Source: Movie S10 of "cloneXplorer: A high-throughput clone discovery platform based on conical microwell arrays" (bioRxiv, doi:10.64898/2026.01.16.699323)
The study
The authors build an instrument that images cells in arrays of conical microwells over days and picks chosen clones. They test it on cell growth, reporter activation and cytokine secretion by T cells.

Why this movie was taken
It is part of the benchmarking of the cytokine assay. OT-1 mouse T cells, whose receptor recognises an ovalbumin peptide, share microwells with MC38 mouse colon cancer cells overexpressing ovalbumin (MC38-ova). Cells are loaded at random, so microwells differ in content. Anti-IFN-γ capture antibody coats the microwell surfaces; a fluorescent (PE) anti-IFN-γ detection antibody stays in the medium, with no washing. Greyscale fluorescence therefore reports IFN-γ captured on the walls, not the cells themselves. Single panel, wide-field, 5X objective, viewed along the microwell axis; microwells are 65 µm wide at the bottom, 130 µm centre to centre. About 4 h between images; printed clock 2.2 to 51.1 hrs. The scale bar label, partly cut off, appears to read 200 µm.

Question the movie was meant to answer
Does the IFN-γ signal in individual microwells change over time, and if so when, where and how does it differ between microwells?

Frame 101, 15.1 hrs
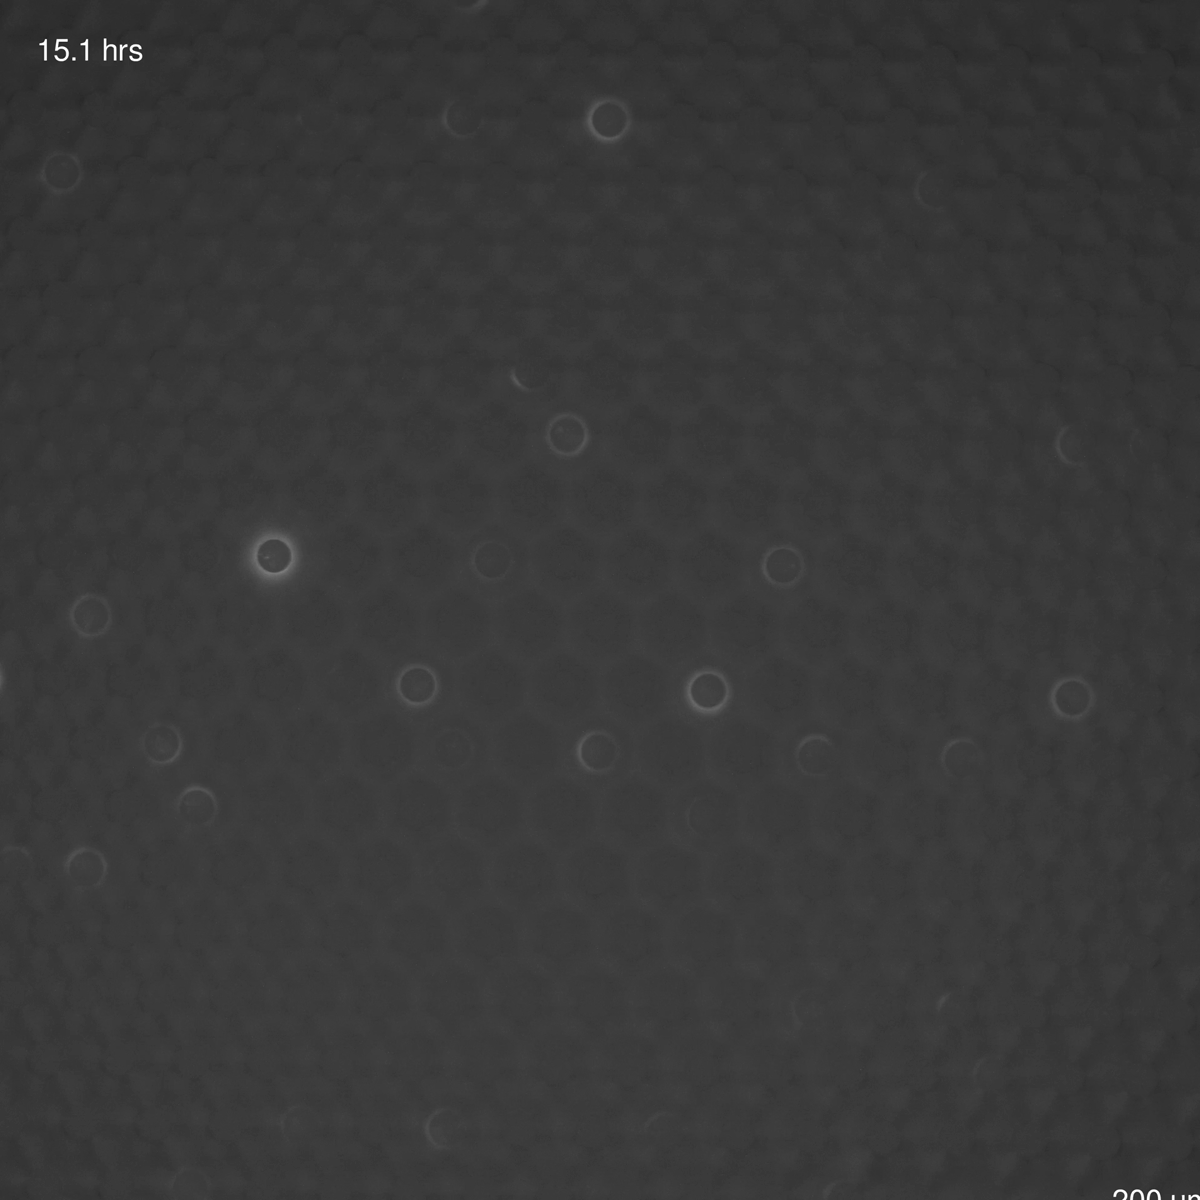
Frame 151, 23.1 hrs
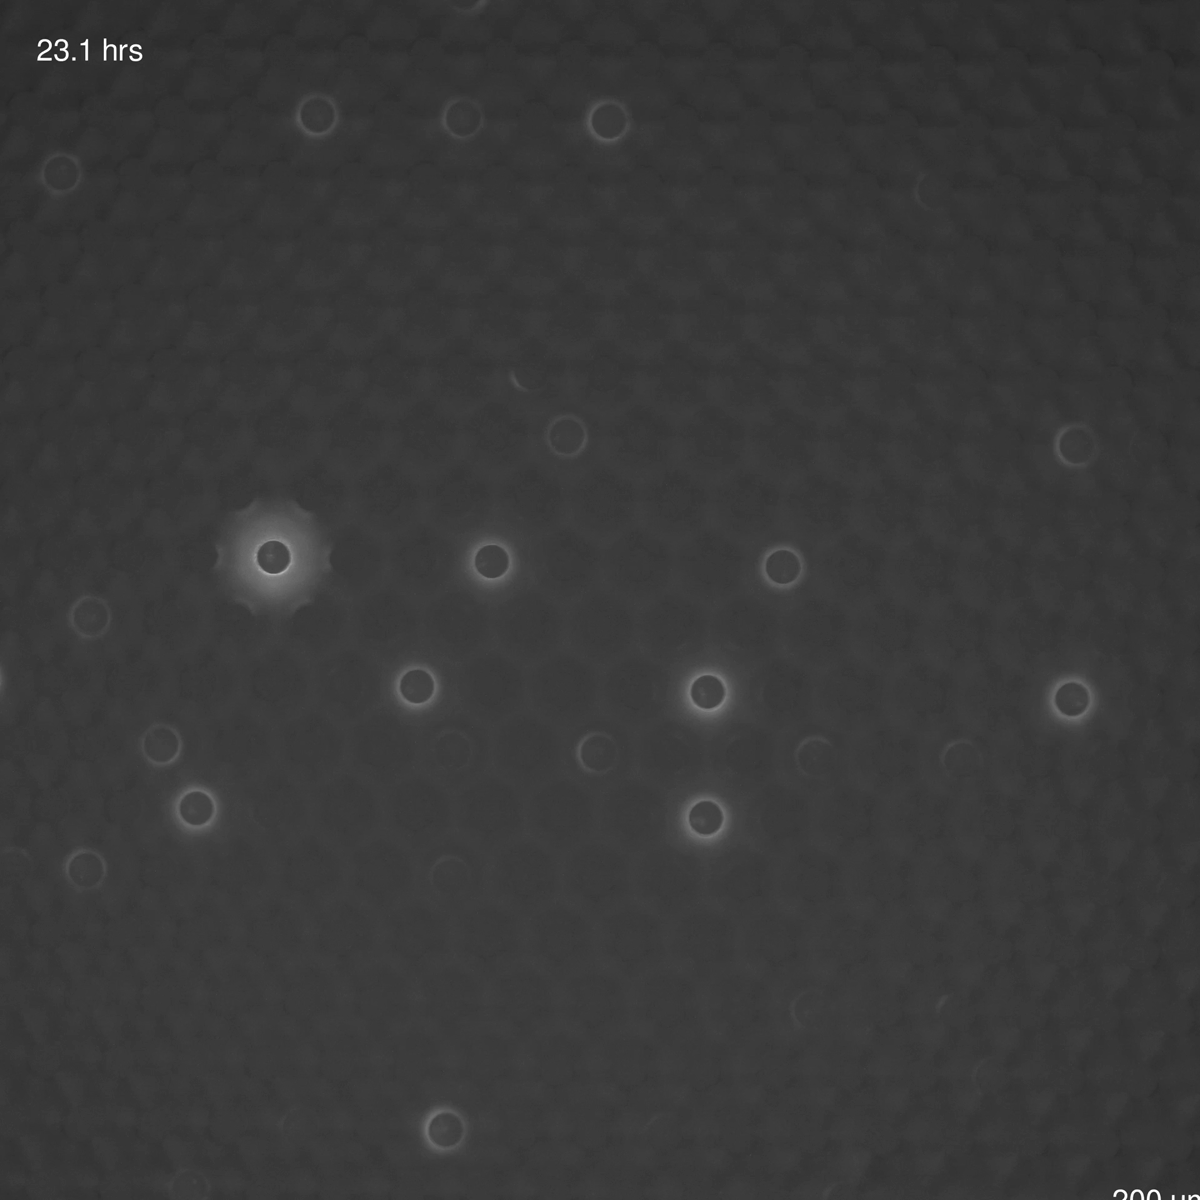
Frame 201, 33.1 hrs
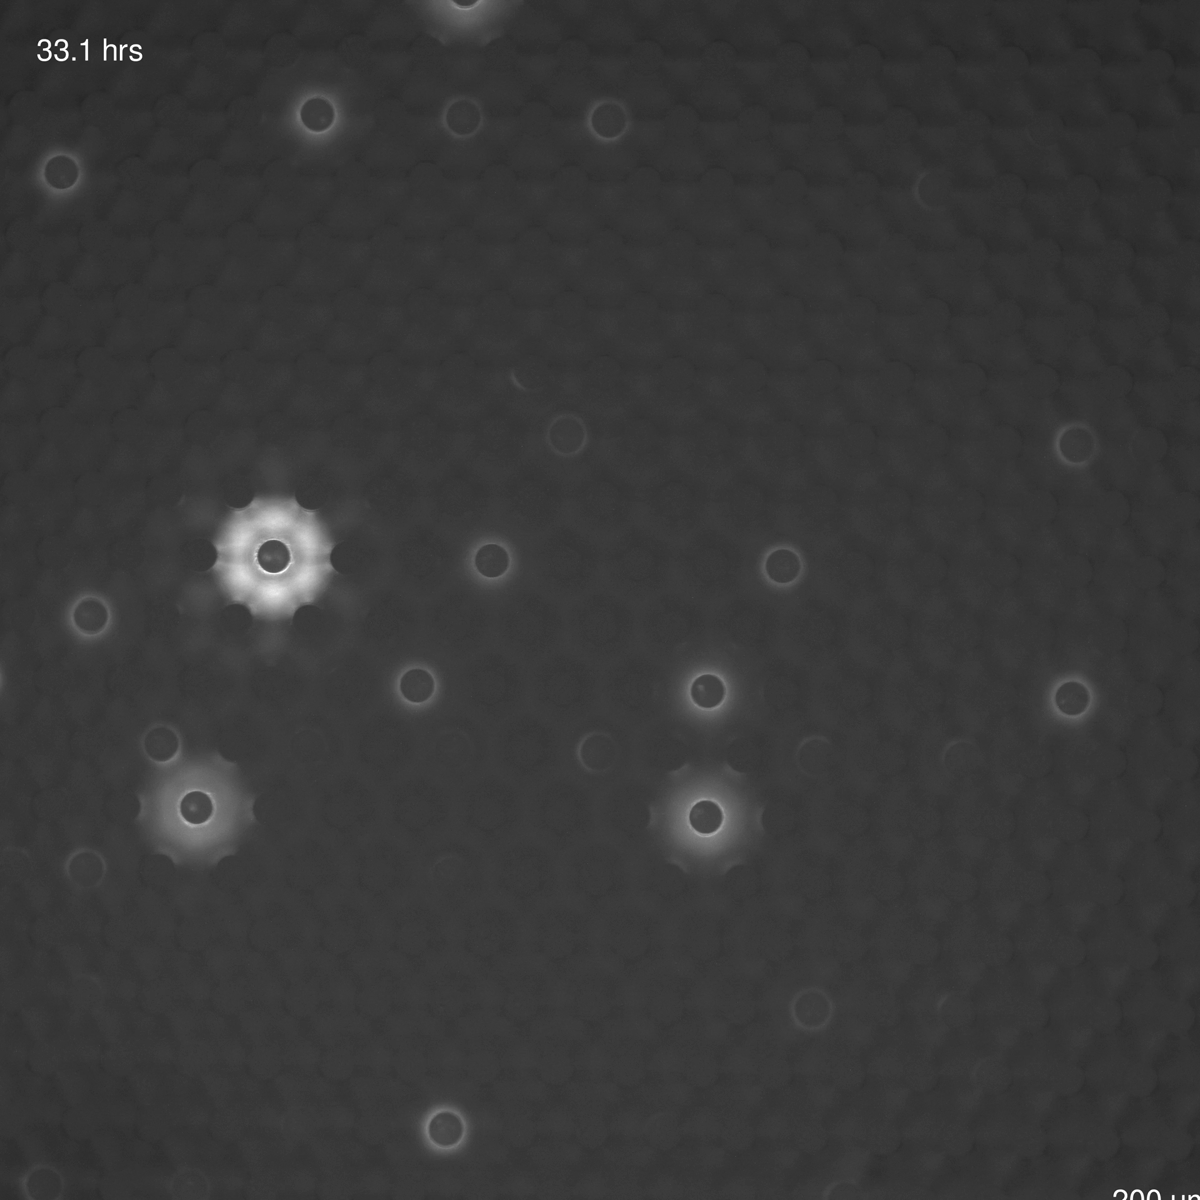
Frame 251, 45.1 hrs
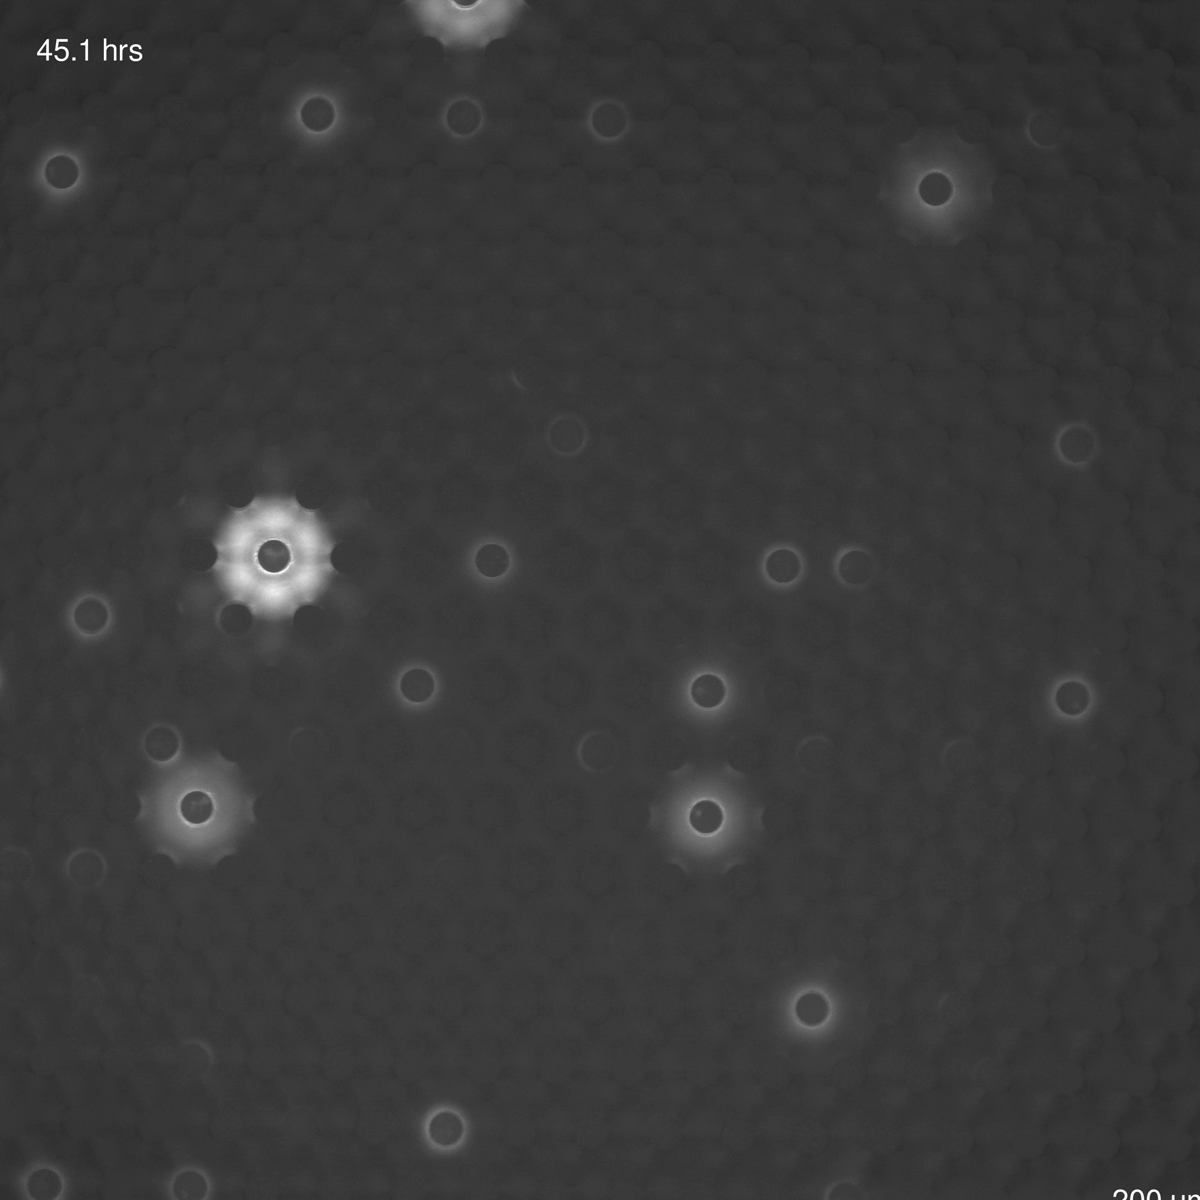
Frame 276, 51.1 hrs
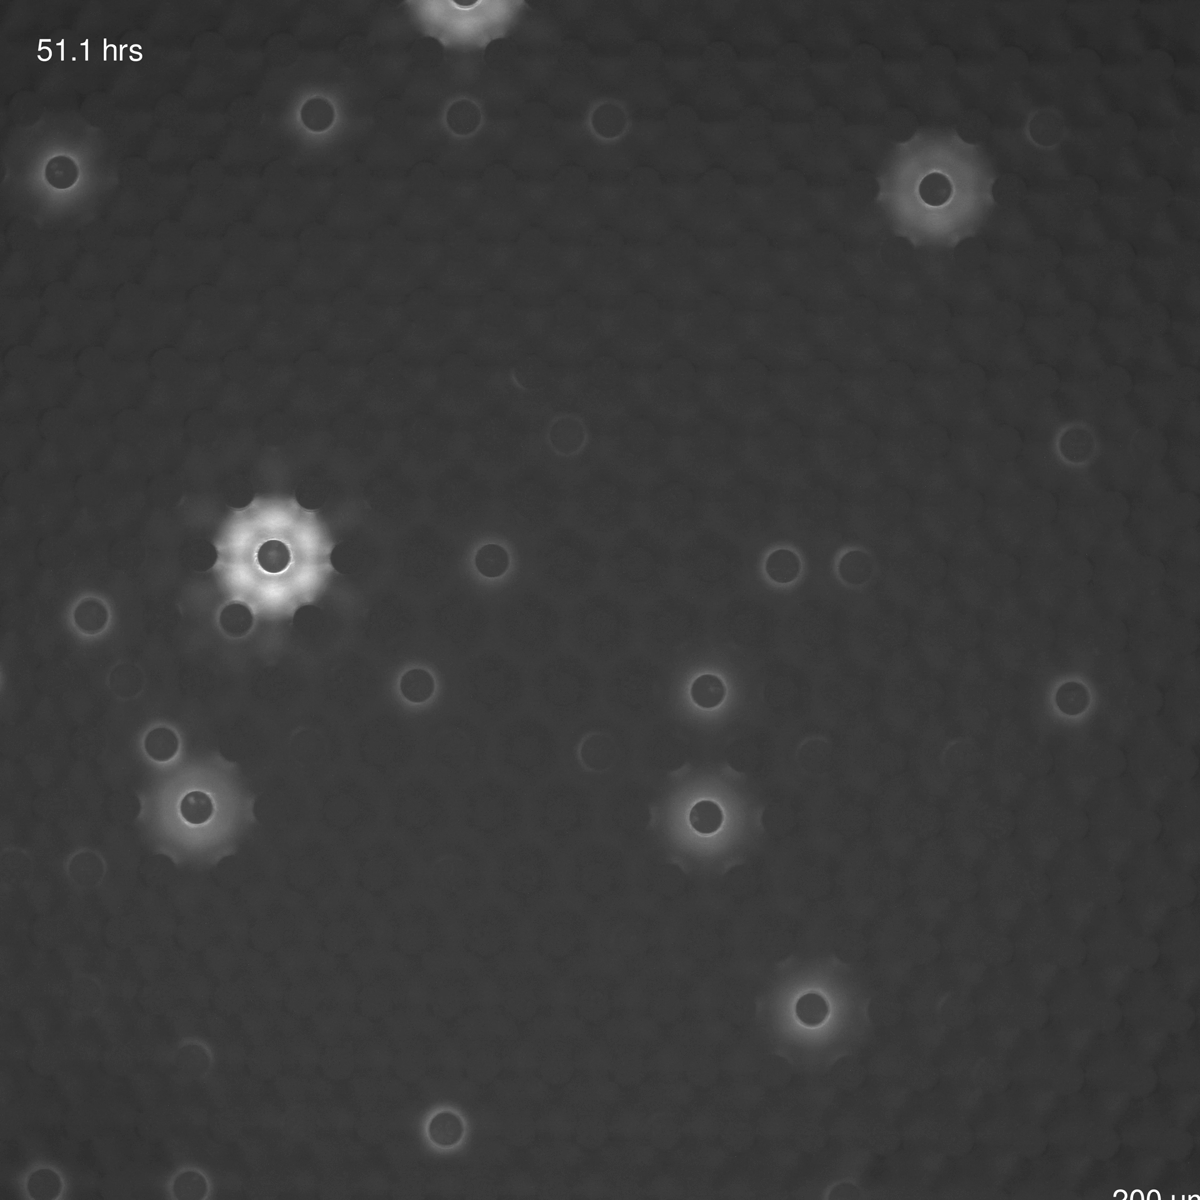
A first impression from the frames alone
A contiguous chain of late-starting wells bridges two strong secretors. Seen: a neighbour of the brightest well gains its own arc by 45.1 h and a ring by 51.1 h. A long-weak ring touching the left haloed well brightens all round by 51.1 h. A very faint new ring appears at 51.1 h in the well between these two. By the end a continuous line of wells carries signal between two strong sources. Known: IFN-γ raises MHC class I and antigen processing in many tumour cells. Inference: overlapping cytokine fields from two sources may have primed silent wells so that activation spread between nominally isolated compartments. Alternatives are chance, spilled IFN-γ binding without new secretion, or cells that moved between wells. Most other neighbours of strong wells stay dark, and other late starters lie far from halos, so the evidence is suggestive only.

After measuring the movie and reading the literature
Late cytokine rings cluster, but no connected chain
Three microwells lying between two strongly secreting wells lit up or brightened late, but silent wells break the supposed chain, one of the three was already active before its strong neighbour, and a plate-wide check did not confirm that activity spreads from well to well.

In this assay a T cell that recognises its tumour target releases IFN-γ, which sticks to the wall of its open microwell and shows as a ring. The first reader saw late rings joining two strong wells and suggested that activation spread between wells.

The test that would settle this cannot be run here: no brightfield shows which wells of this field hold T cells, and there are no receptor-deficient tumour cells. One measurement also goes against my reading. Of 12 wells within three pitches of both strong wells, 3 gained late, against 4 of 266 others (p = 0.002). That test was suggested by the cluster itself, in one field, so it is a lead and not confirmation.

The three late changes are real. The images are well registered, and against a noise of 0.22 grey levels the well beside the brightest one goes 6.3, 17.3, 26.0 over the last three images, the ring beside the left haloed well jumps from 9.8 to 23.8, and a faint third ring goes from -1.0 to 3.8.

The chain is not real. The third ring does not touch the well beside the brightest one, and the wells that would link them stay flat to the end; 9 of the 12 between-wells show no late gain. Nor were all members silent: the ring beside the left strong well was visible at 7 h (1.9), when that well was barely above background (0.7).

Touching one strong well is not clearly enriched: 2 of 7 late gains (p = 0.08), 1 of 3 wholly new wells (p = 0.20), 1 of 6 onsets after 27 h (p = 0.36). In the plate map of Movie S11, 1 of 8 MC38-ova settings shows late spots closer to strong spots than equally bright early ones, and 0 of 4 for the second-nearest strong spot, though all four lean that way. Power for doubled odds is only about 45 to 65%. The peptide-fed column gives 4 of 8, in crowded wells with blur and spill uncontrolled.

Captured spill, which the authors recognise, fits poorly: the new arc starts on the far side and the 5 other neighbours do not rise. Cell crossing stays possible; the authors say adherent cells can migrate between wells.

IFN-γ acting on tumour cells at a distance is known (PMC10368531). The likeliest reading is independent, asynchronous activation with a chance cluster, about 68%; spread by a soluble signal is about 10%. Cause is inferred throughout.

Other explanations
(1) Spread by a soluble signal such as IFN-γ, through MHC-I or otherwise: about 10%. For: 3 of 12 between-wells against 4 of 266, post hoc; in the peptide-fed MC38 column of Movie S11, 4 of 8 settings give p<0.05 (0.001 to 0.29). Against: no confirmed effect in MC38-ova; second-nearest distance is 0 of 4 even in the peptide column. That column is crowded, so blur, spill and cell density are uncontrolled. Mechanism wholly untested.
(2) Cells crossing between wells: about 10%. For: the paper's discussion says adherent cells can migrate along walls into adjacent microwells. Against: a non-adhesive coating was used to reduce migration and no crossing was noticed by eye, untracked, in one crop of Movie S9. Not testable in this field.
(3) Cytokine captured from the neighbour: about 8%. For: the Methods attribute strong asymmetry to it. Against: at (-1,1) the new arc starts on the far side, 5 of 5 other wells touching the bright one do not rise, and (-3,3) rises all round. Older near-side arcs may be spill or halo.
(4) Optical artefact, halo or drift as the whole cause: about 4%. Registration is stable and the bright well changes only 100.0 to 103.6 as the rings rise; part of it is saturated (gain-boosted display; 350 pixels at 254 or above in the frame), so its true change is uncertain.

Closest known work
PMC12871585, the source preprint (opened, passages): same assay, and it already names capture of cytokine from an adjacent well; it does not discuss late onset between strong wells in what I read. PMC10368531 (opened, passages): nearest biology. CD4+ CAR T-cell IFN-γ diffuses widely and acts on tumour cells at a distance, in vivo and in Transwells; it reads STAT1 and tumour death, not further T cells starting to secrete in separate microwells. PMC10365996 (opened by term search only): real-time secretion in microwells; no crosstalk passage was returned. PMC5570329 (not opened): dynamic cytokine secretion in nanowells. What is left as new: only an unproven, post-hoc cluster of 3 wells.

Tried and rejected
Matching Movie S9 brightfield to this field: lattice phases differ by about 15 and 19 px, and a 20 of 20 occupancy match at one of many shifts is not decisive with 76% of wells occupied. A check tests superseded by a check (top well misplaced; (-1,1) omitted from onset after 27 h). Movie S11 cannot resolve touching wells: spots nearer than 2.6 px were excluded, so direct adjacency is untested there. Unmatched permutation in Movie S11: p = 0.15 to 0.29 in three MC38-ova settings and 0.026 in one; peptide column 0.004 to 0.088; replaced by the brightness-matched version. The random-position comparison gave p 0.001 to 0.36 in MC38-ova but early weak spots show the same closeness (Fisher p 0.13 to 1.0). Column 6 run failed, no result. Many settings, no multiplicity correction. The first planted effect was crude; a check gives proper power.

